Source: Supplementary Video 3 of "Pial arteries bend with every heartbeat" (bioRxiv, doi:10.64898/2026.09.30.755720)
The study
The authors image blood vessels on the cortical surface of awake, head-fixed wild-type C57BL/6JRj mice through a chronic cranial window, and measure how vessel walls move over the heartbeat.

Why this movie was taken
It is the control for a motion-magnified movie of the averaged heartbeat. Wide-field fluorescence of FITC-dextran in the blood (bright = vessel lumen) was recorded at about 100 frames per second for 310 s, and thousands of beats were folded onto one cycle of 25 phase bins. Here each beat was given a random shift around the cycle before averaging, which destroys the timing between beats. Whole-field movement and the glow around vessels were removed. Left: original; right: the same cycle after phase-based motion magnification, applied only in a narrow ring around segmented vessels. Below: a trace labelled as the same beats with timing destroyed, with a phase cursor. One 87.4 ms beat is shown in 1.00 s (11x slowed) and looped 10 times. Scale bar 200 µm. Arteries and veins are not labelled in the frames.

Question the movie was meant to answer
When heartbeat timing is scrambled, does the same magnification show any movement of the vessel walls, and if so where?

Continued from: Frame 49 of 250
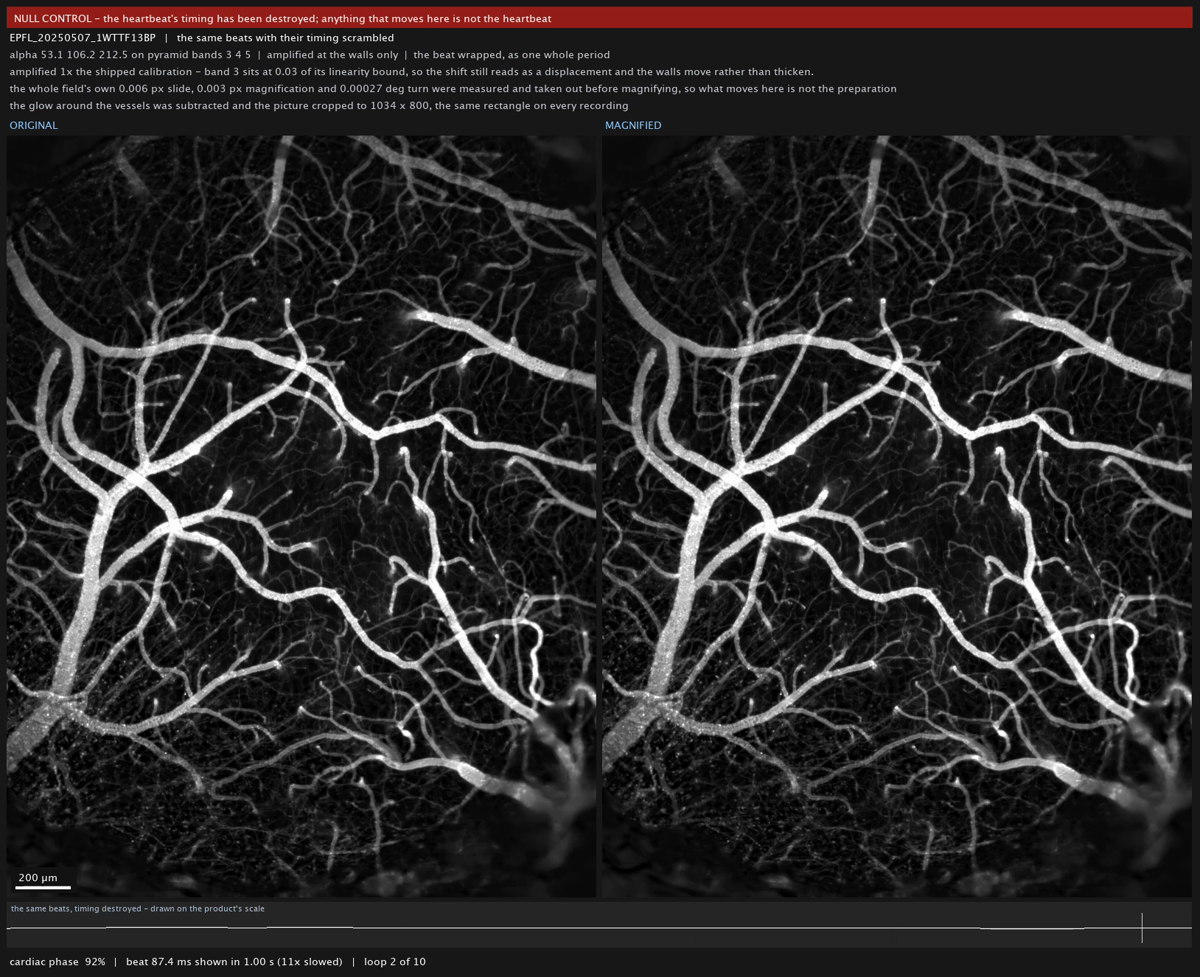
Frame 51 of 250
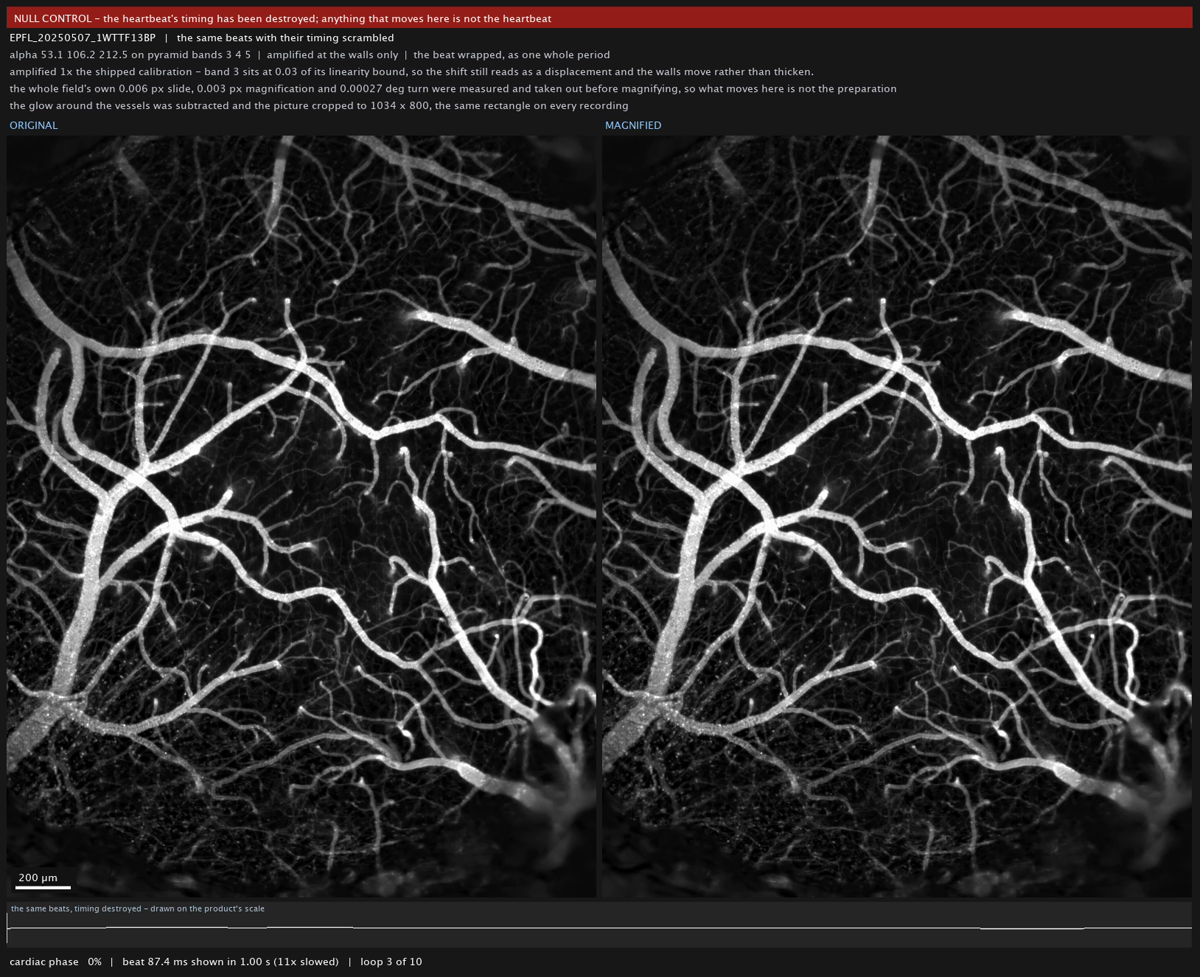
The pial vessels again show no visible distension or recoil as the averaged beat passes from phase 92% through 96% and restarts at 0%. In the magnified view, the trunks, crossings and bright-tipped branches keep their calibre and course, and the trace stays nearly flat. This is the same join seen at the end of the first loop, so it adds no independent evidence.

What the scrambled average does keep is each vessel's mean calibre over the 310 s recording. In arteries, that mean is set by average blood pressure acting against elastic walls and smooth-muscle tone; in the thinner-walled veins it depends more on low filling pressure. Pulses and slow tone changes around the mean would be blended into very slightly softer lumen edges, probably too slight to see here. The steady outlines therefore describe the network's average state and cannot show which vessels pulse most.

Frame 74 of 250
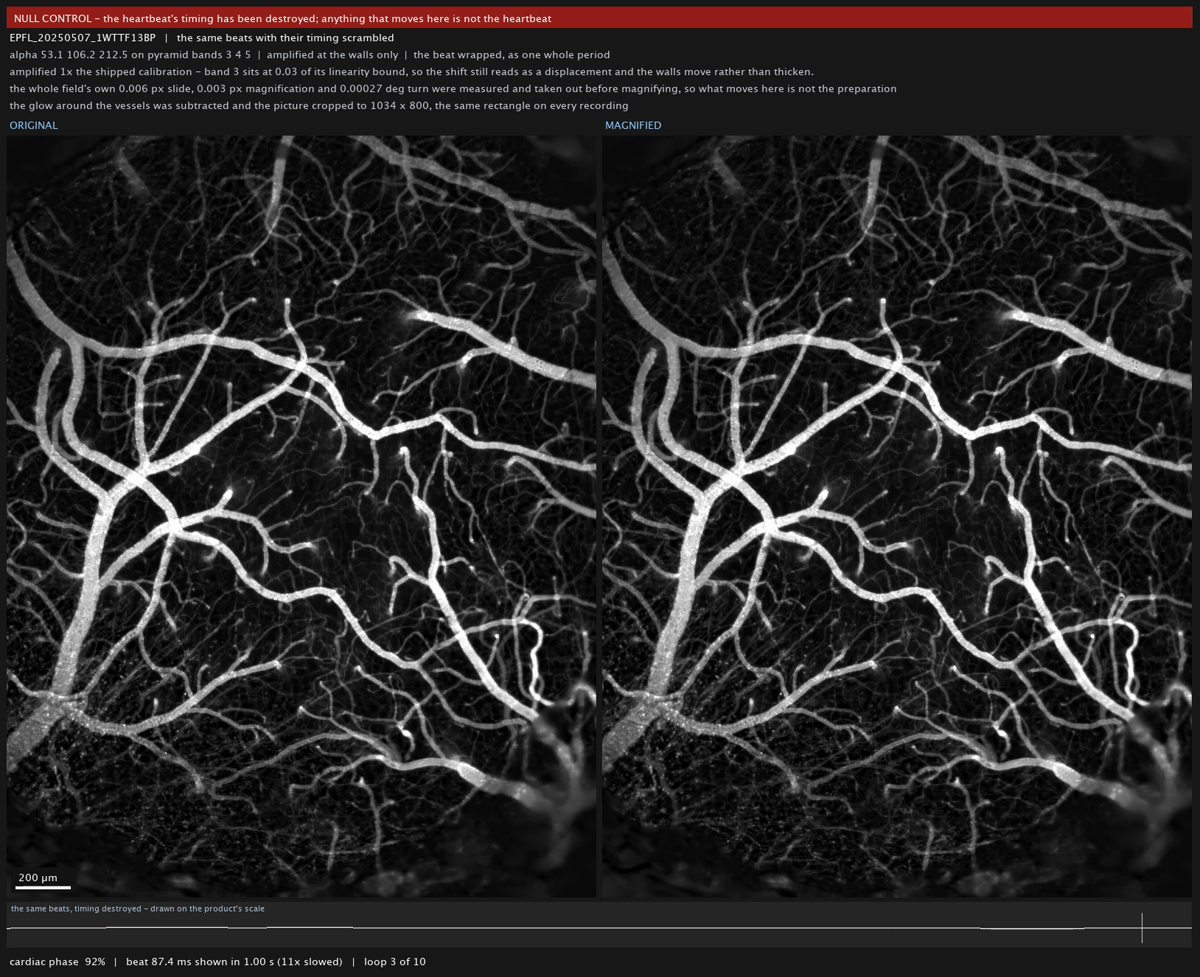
The pial vessels show no visible distension or recoil from phase 0% to 92% of the third loop. In the magnified view, the trunks, crossings and bright-tipped branches keep their calibre and course, and the trace strays from flat by little more than its own line thickness. The same averaged beat is replaying, so this repeats the null result without adding to it.

Breathing is one vascular rhythm not yet considered. In awake mice it usually runs at a few cycles per second, well below the roughly 11 beats per second here, and it can change venous filling through chest pressure. If it is not locked to the heart, it should largely average out in both the scrambled and the correctly timed movies. Comparing the two therefore tests mainly for heart-locked motion, and the stillness here says little about whether veins respond to breathing.

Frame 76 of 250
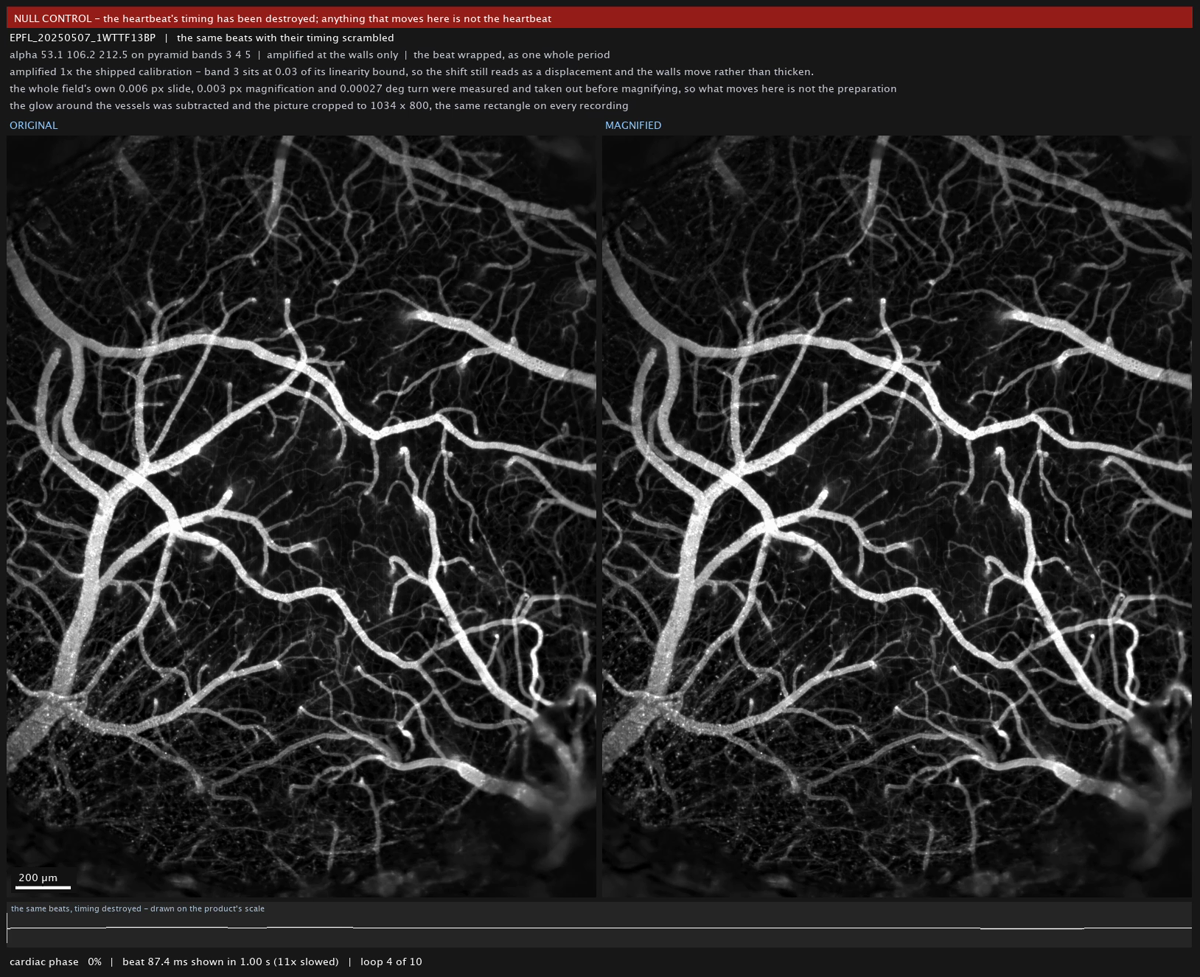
The pial vessels show no visible distension or recoil as the averaged beat passes from phase 92% through 96% and restarts at 0% for the fourth loop. The magnified trunks, crossings and bright-tipped branches keep their calibre and course, and the trace stays nearly flat. This is the same averaged beat replaying, so the null result is unchanged and gains no new support.

The faint drift found over the cycle is probably a remnant of the heartbeat itself. It follows the same vessels as the correctly timed movie, with the same pattern of neighbouring stretches moving in opposite directions, at about 2 to 3% of the size and displaced by one shared offset of about 14% of the beat, or 12 ms. Camera noise should not copy the arterial tree, whereas thousands of randomly shifted beats should leave just such a small copy with an arbitrary timing. The frame's banner says that anything moving here is not the heartbeat; strictly, a little of the heartbeat probably survives, too small to explain the large motion seen when beats are aligned.

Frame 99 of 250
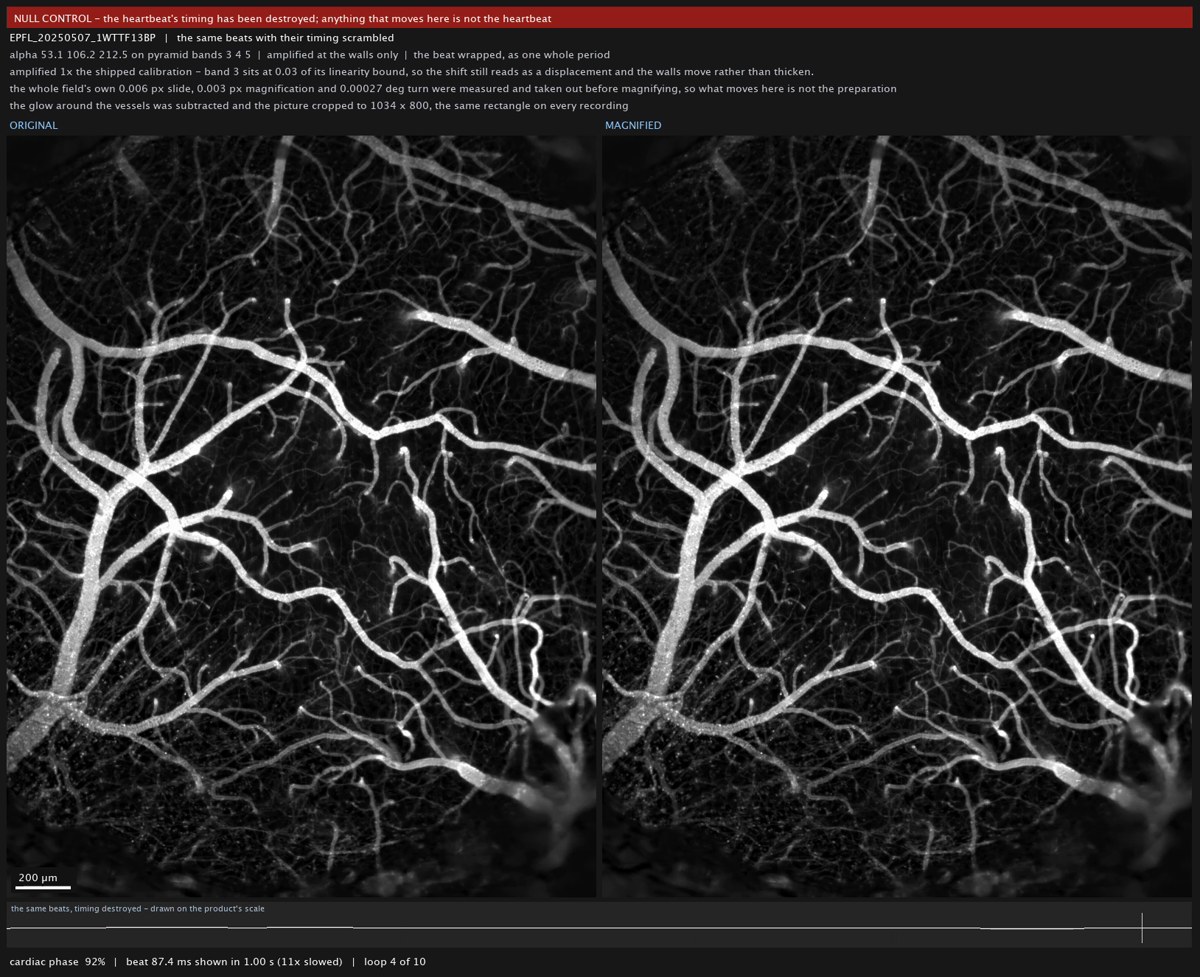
The pial vessels again show no visible distension or recoil from phase 0% to 92% of the fourth loop. In the magnified view, the trunks, crossings and bright-tipped branches hold their calibre and course, and the trace stays nearly flat. The same averaged beat is replaying, so the null result gains no new support.

The 0.006 px whole-field slide removed beforehand gives a sense of scale. At about 2.7 µm per camera pixel, it is roughly 16 nm of shared movement. The correctly timed movie reports 0.061 px, so most of the brain's slide was locked to the heart and vanished with the timing; the remainder is probably heartbeat, brain or head motion that did not fully average out. Left in, it would have slid every vessel together by a fraction of a pixel after magnification.

Opposite walls moving the same way do not by themselves mean tissue slide, however. In the correctly timed movie the arteries mostly sway sideways, with both walls shifting together and width changing less, and neighbouring stretches go opposite ways. Local sway, widening and shared slide are therefore three separate patterns, and none is visible here. The fine capillary mesh may lie outside the segmented ring, so its stillness says little.

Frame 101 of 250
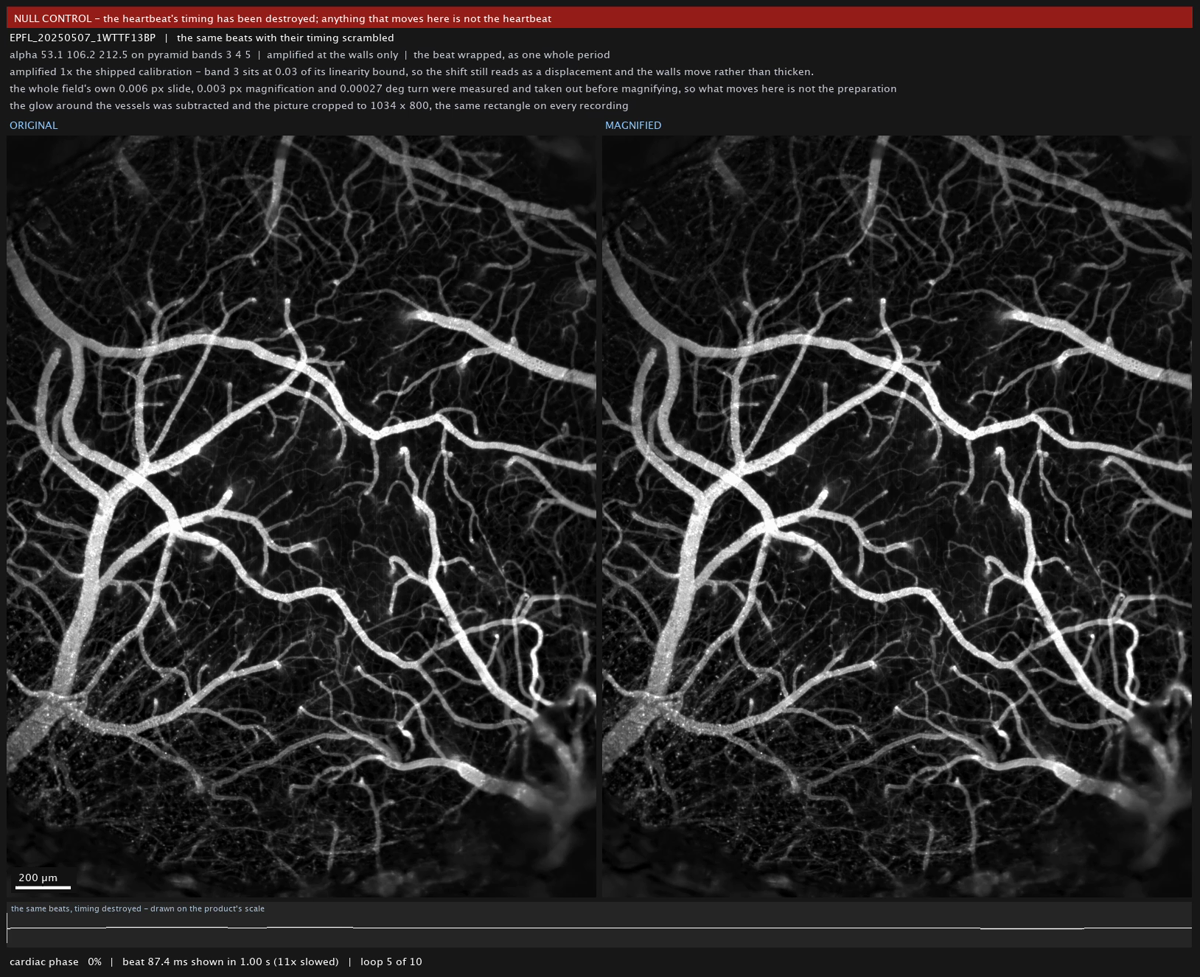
The pial vessels show no visible distension or recoil as the averaged beat passes from phase 92% through 96% and restarts at 0% for the fifth loop. The magnified trunks, crossings and bright-tipped branches keep their calibre and course, and the trace stays nearly flat. The same averaged beat is replaying, so the null result gains no new support.

The blood itself was also moving during recording. In other work, red cells travel at millimetres per second in pial vessels, passing as dark gaps in the labelled plasma, so averaging 310 s should blur them into even lumens. The fine bright specks on and around the lower-left trunk keep their places, so they are unlikely to be flowing cells. They could be perivascular or meningeal macrophages that took up dextran, or fixed optical or camera texture; this movie cannot tell which.

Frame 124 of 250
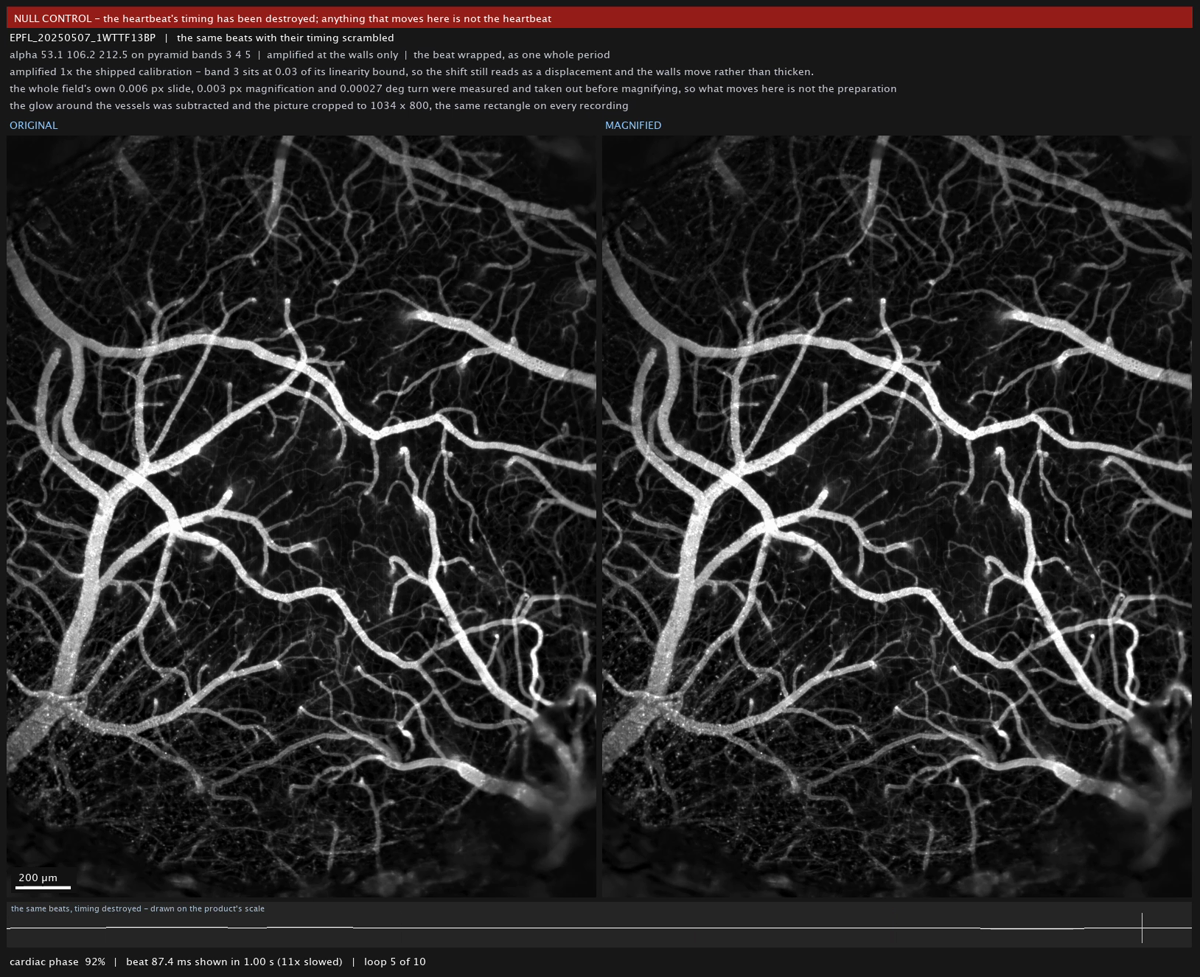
The pial vessels show no visible distension or recoil from phase 0% to 92% of the fifth loop. In the magnified view, the trunks, crossings and bright-tipped branches hold their calibre and course, and the trace stays nearly flat. The same averaged beat is replaying, so the null result gains no new support.

The crossings near the left trunk are where motion could most easily be misassigned. The correctly timed movie suggests which vessel is which: the curved limb that descends from the arching vessel and crosses the trunk's upper-right branch sways with the heart, so it is probably an artery, while the left trunk barely moves and is probably a vein. An artery lying against a vein could press on the softer venous wall and make the vein seem to pulse by itself. Overlapping lumens also share an edge in wide-field images, so one vessel's movement can be credited to the other. Neither lumen shifts at these crossings here, so the magnification is not visibly inventing motion where edges overlap. Scrambling would cancel real artery-to-vein pushing as well, however, so this control cannot tell whether it occurs.

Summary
Pial arteries spread blood over the cortex and veins collect it. FITC-dextran in the plasma shows their lumens, so wall positions are inferred from lumen edges. In other work, each heartbeat widens pial arteries quickly before they narrow more slowly (PMC6242982). Here the averaged beat lasts 87.4 ms, about 690 beats per minute. In the correctly timed movie of the same recording, the arteries chiefly sway sideways, by about 1 to 3 µm before magnification, while the left trunk and the long straight vessel on the right, probably veins, barely move. Giving each beat a random phase should shrink heart-locked motion to roughly 2% across about 3,500 beats.

In the first loop (0–1 s of playback), trunks, crossings and side branches kept their calibre and course to the eye from phase 0% through 68%, 80%, 88% and 92%, and across the restart. The same held up to phase 92% of loop 5 (about 5 s). These loops replay one averaged beat and are not independent repeats. Measurement does find a small drift of the probable arteries in the magnified view, under one camera pixel. The arteries were almost certainly still pulsing in the mouse; their near stillness reflects lost timing, not rigid walls.

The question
With timing scrambled, no wall movement is visible by eye, but a faint remnant can be measured. It is largest in the curved limb beside the left trunk, with an apparent swing of about 2 µm after magnification, and smaller in the arching vessel and the tortuous central vessel. The left trunk shifts about 0.2 µm and the long right-hand vessel less than 0.1 µm. Frames 1, 18, 21, 23, 24 and 26 cover the first cycle, and frames 49, 76 and 124 show the same outlines later. The trace strays by about its line thickness, no more than about 4% of the correctly timed trace.

The remnant copies the arterial pattern of the correctly timed movie at about 2 to 3% of its size, with one shared timing offset, so it is probably uncancelled heartbeat rather than noise. The control therefore argues clearly that magnification and noise do not create the large motion. It remains partial: tissue outside the magnified ring is not tested, only one animal is shown, and motion artefacts locked to the heartbeat would cancel as well.

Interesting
First, several branches end in abrupt bright tips. They are probably penetrating arterioles or ascending venules seen end-on, where dye is viewed through a longer column (moderately sure). Two-photon stacks would show their depth, and flow direction would separate the two types.

Second, the wide left trunk, its upper-right branch and the arching vessel seem to form a closed loop, but they are probably a vein and an artery crossing. The branch continues beyond the arch to its own tip, and in the correctly timed movie the arch sways while the trunk does not (moderately sure). Depth imaging with flow measurements would tell.

Third, fine bright specks around the lower-left trunk keep their places despite averaging, so they are unlikely to be flowing cells. In another recording from the study, a similar speck shifts with the tissue by a few micrometres, which makes fixed camera texture less likely. Perivascular or meningeal macrophages that took up dextran are possible (low confidence). Imaging before dye injection and labelling CD206 would test this.

